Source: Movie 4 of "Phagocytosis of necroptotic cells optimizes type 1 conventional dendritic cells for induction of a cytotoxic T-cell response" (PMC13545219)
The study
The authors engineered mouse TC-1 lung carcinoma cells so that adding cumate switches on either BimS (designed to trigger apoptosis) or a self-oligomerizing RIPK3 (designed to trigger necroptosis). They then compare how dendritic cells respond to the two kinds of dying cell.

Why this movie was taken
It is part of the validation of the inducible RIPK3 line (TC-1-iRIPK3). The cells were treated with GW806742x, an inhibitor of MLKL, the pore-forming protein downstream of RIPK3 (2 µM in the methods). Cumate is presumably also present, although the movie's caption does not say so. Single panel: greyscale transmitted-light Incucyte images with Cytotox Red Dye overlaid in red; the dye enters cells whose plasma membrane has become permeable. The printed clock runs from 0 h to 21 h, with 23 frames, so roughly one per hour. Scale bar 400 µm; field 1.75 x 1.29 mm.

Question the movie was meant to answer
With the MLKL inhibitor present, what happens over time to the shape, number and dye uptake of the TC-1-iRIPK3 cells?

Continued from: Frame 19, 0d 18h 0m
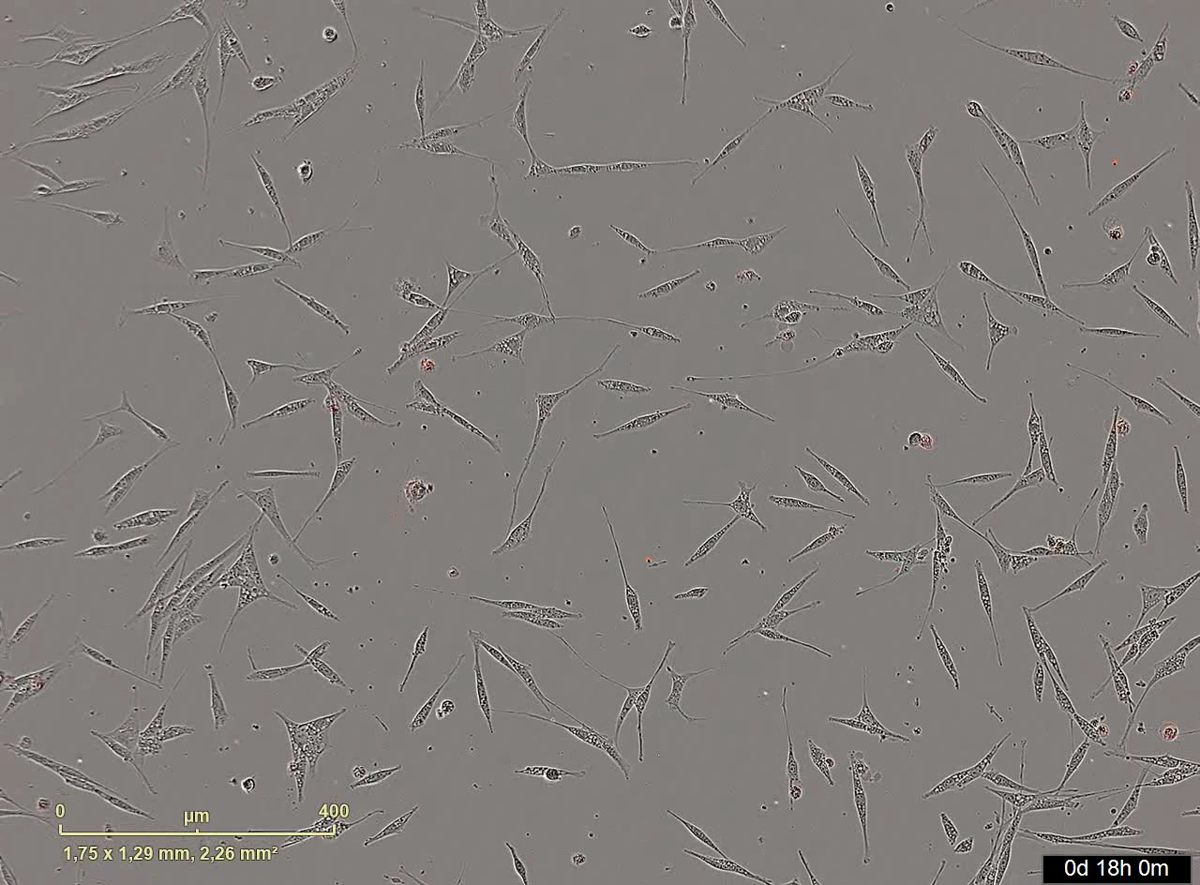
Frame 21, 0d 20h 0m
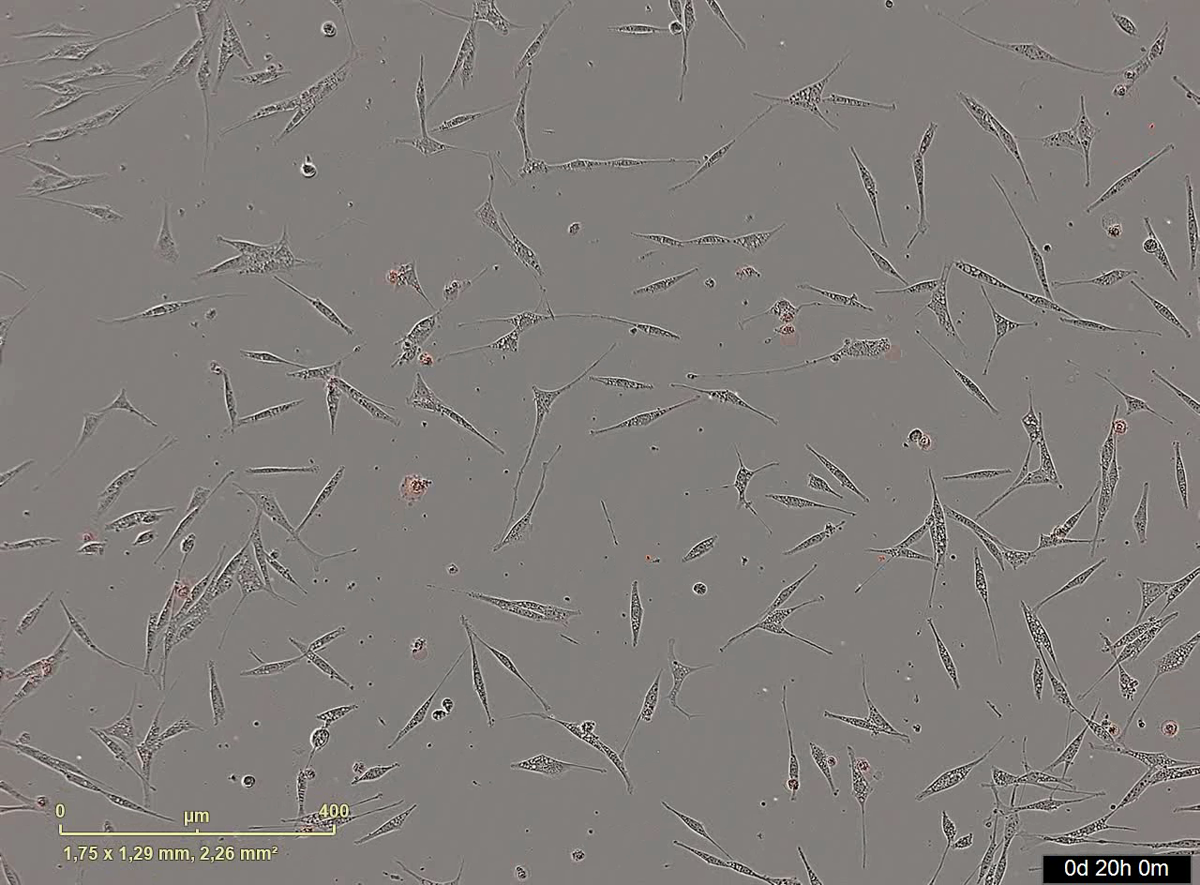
Death among the TC-1 cells quickens slightly, with stained patches of cell-like size rising from about 18 at 18 h to 25 at 20 h. One cell shows the sequence clearly. Left of centre, a spindle intact at 18 h is, an hour later, a compact, irregular body with a pale balloon and a trace of Cytotox Red, and by 20 h it is strongly stained. The ballooned body right of centre that barely stained at 18 h is also clearly positive by 19 h. Collapse and ballooning thus come before most of the leakage, as in secondary rupture after apoptosis, though residual MLKL pores are not excluded. Stained remains in the cluster at the left edge persist and brighten.

Living neighbours still drive shape changes. Two centrally placed cells shorten sharply and leave thin, dye-negative process remnants on the dish, probably through contraction against firm adhesions; both remain unstained. Near the top right, rounded ends flatten into spindles, so these were not committed to death.

At the left, an elongated body with a constricted middle separates into two short cells. It already looked like two cells end to end, so they probably pulled apart rather than divided. Most cells remain spread and impermeable.

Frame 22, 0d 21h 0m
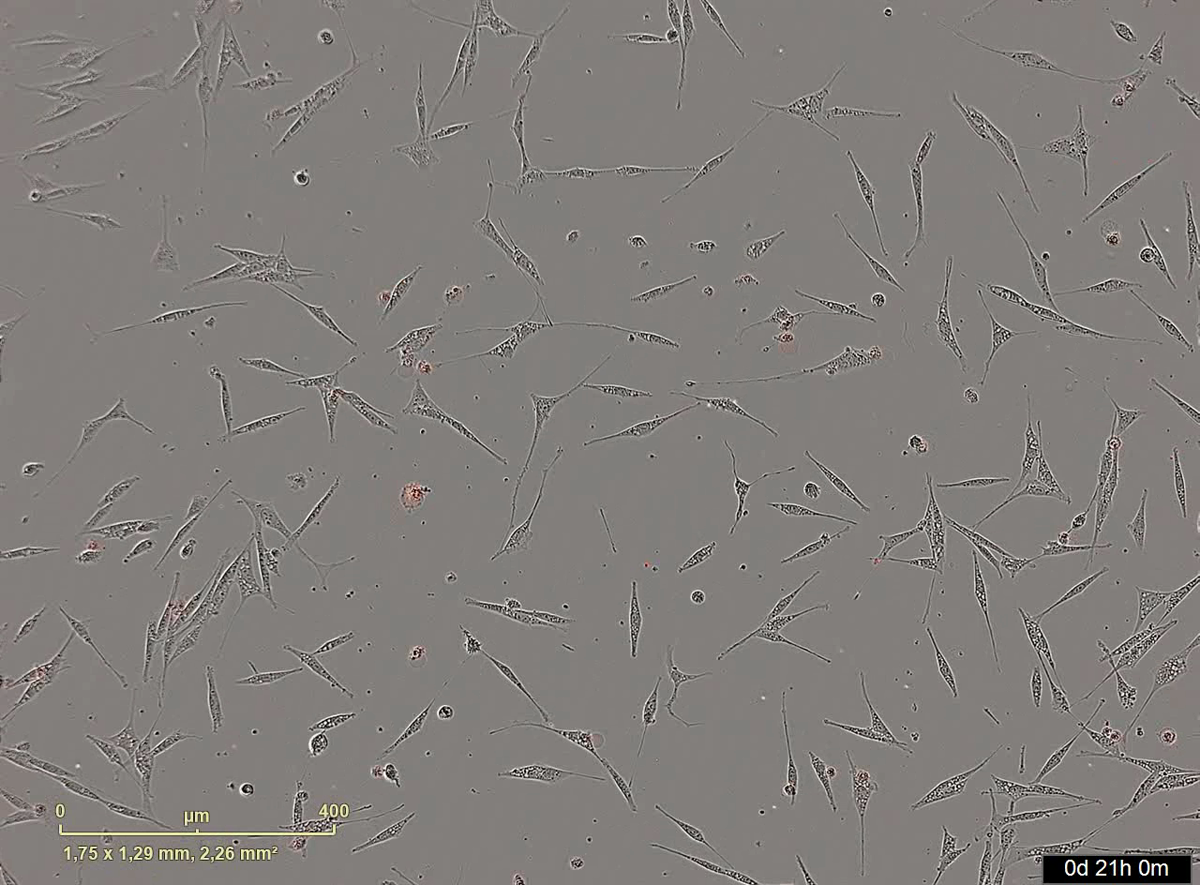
More TC-1 cells contract in this last hour, and nearly all of the newly rounded ones still exclude Cytotox Red. Left of centre, a slender spindle becomes an unstained cluster of blebs, the apoptosis-like shape that preceded leakage in an earlier cell. In the upper centre, a chain of joined cells breaks into two compact bodies and one short spindle, while single spindles at right and below centre shrink to compact bodies. Such collapse probably reflects actomyosin contraction as adhesions release. RIPK3–caspase-8 signalling could drive it, but mitosis or reversible rounding remains possible for the smoother bodies.

At left, two overlapping cells that had looked like one forked spindle slide apart end to end, so this is probably not a division. The area covered by cells is falling slightly, and the population has not clearly expanded. The survivors are conspicuously granular and vacuolated.

By 21 h, most cells remain spread and impermeable, with about 26 stained patches in the field. In the companion movie without the inhibitor, most cells are round, shrunken bodies by now. GW806742x therefore largely prevents RIPK3-driven death over this period, if induction was the same, while a slow, scattered death continues by a route the movie does not identify.

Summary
RIPK3 that self-oligomerizes should phosphorylate MLKL, which permeabilizes the plasma membrane and admits Cytotox Red. GW806742x targets MLKL, so it tests whether RIPK3 can kill without that step; RIPK3 can also signal through caspase-8. From 0 to 6 h, TC-1 cells finish attaching, lengthen into spindles and make contacts, and strong dye stays in specks. The first cells die between 7 and 9 h, contracting or ballooning about an hour before they stain. From 10 h, single cells keep contracting, and several gain a pale balloon before or as they stain. At 17–18 h one large flat cell becomes a dye-negative bleb cluster, then stains; by 19–20 h another collapses with a balloon and stains strongly. At 21 h more cells have contracted, mostly still unstained. Other round cells flatten again, so rounding is not always terminal. Cell-covered area rises from about 17% to 24% by 12 h as cells spread, then falls to 21%. Most cells finish spread and dye-negative, but granular and vacuolated.

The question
With the MLKL inhibitor, most TC-1-iRIPK3 cells keep their spindle shape and exclude Cytotox Red for 21 h. Their number shows no clear growth by eye, with no confirmed division and scattered losses; overlapping cells prevent a firm count. Stained patches of cell-like size, including some faint granular cells, go from about 8 (0–9 h) to 13 at 12 h, 18 at 18 h and 26 at 21 h. In the companion movie of the same line without the inhibitor, they rise from 3 to about 110 by 12 h while most cells round up. The drug does not simply hide or stop all death: iBimS cells given it still die in large numbers. The movie therefore supports strong protection. Three limits remain. Neither RIPK3 nor MLKL activation is measured. The iBimS cells also die several hours later with the drug than without it, so slower induction could contribute. And GW806742x may act partly through RIPK1 (PMC12463104).

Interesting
1. Dying cells often contract or bleb before staining, and some balloon (8–20 h). Dye-filled balloons are common in the iBimS apoptosis movies and rare in the uninhibited RIPK3 movie, so these deaths look more apoptotic than necroptotic. In macrophages RIPK3 can activate caspase-8 apoptosis without MLKL (PMC4346630). Residual MLKL activity or background death remain possible. The order is fairly sure, the cause is not. Test with a caspase-3/7 reporter, zVAD, MLKL knockout and uninduced cells, imaging every few minutes.

2. Living cells become granular and vacuolated: bright spots inside spread cells increase by roughly two thirds over 21 h. The iBimS cells given the same drug change similarly, whereas iBimS cells protected by Q-VD-OPh do not, so a drug effect is likelier than a RIPK3 effect. Kinase inhibitors can cause vacuoles by blocking the lipid kinase PIKfyve (PMC10803372); whether this one does is a guess. Confidence is moderate. Test with drug alone and an endolysosomal marker. The same stress might slow growth.

3. Some dye lies within groups of spread cells, notably on the left from 13 h, where a spindle of that group collapsed. Living tumour cells hold, and may engulf, a dead neighbour's remains. The origin is fairly sure, engulfment is not. Test with confocal imaging of mixed, differently labelled cells and a pH-sensitive engulfment dye.

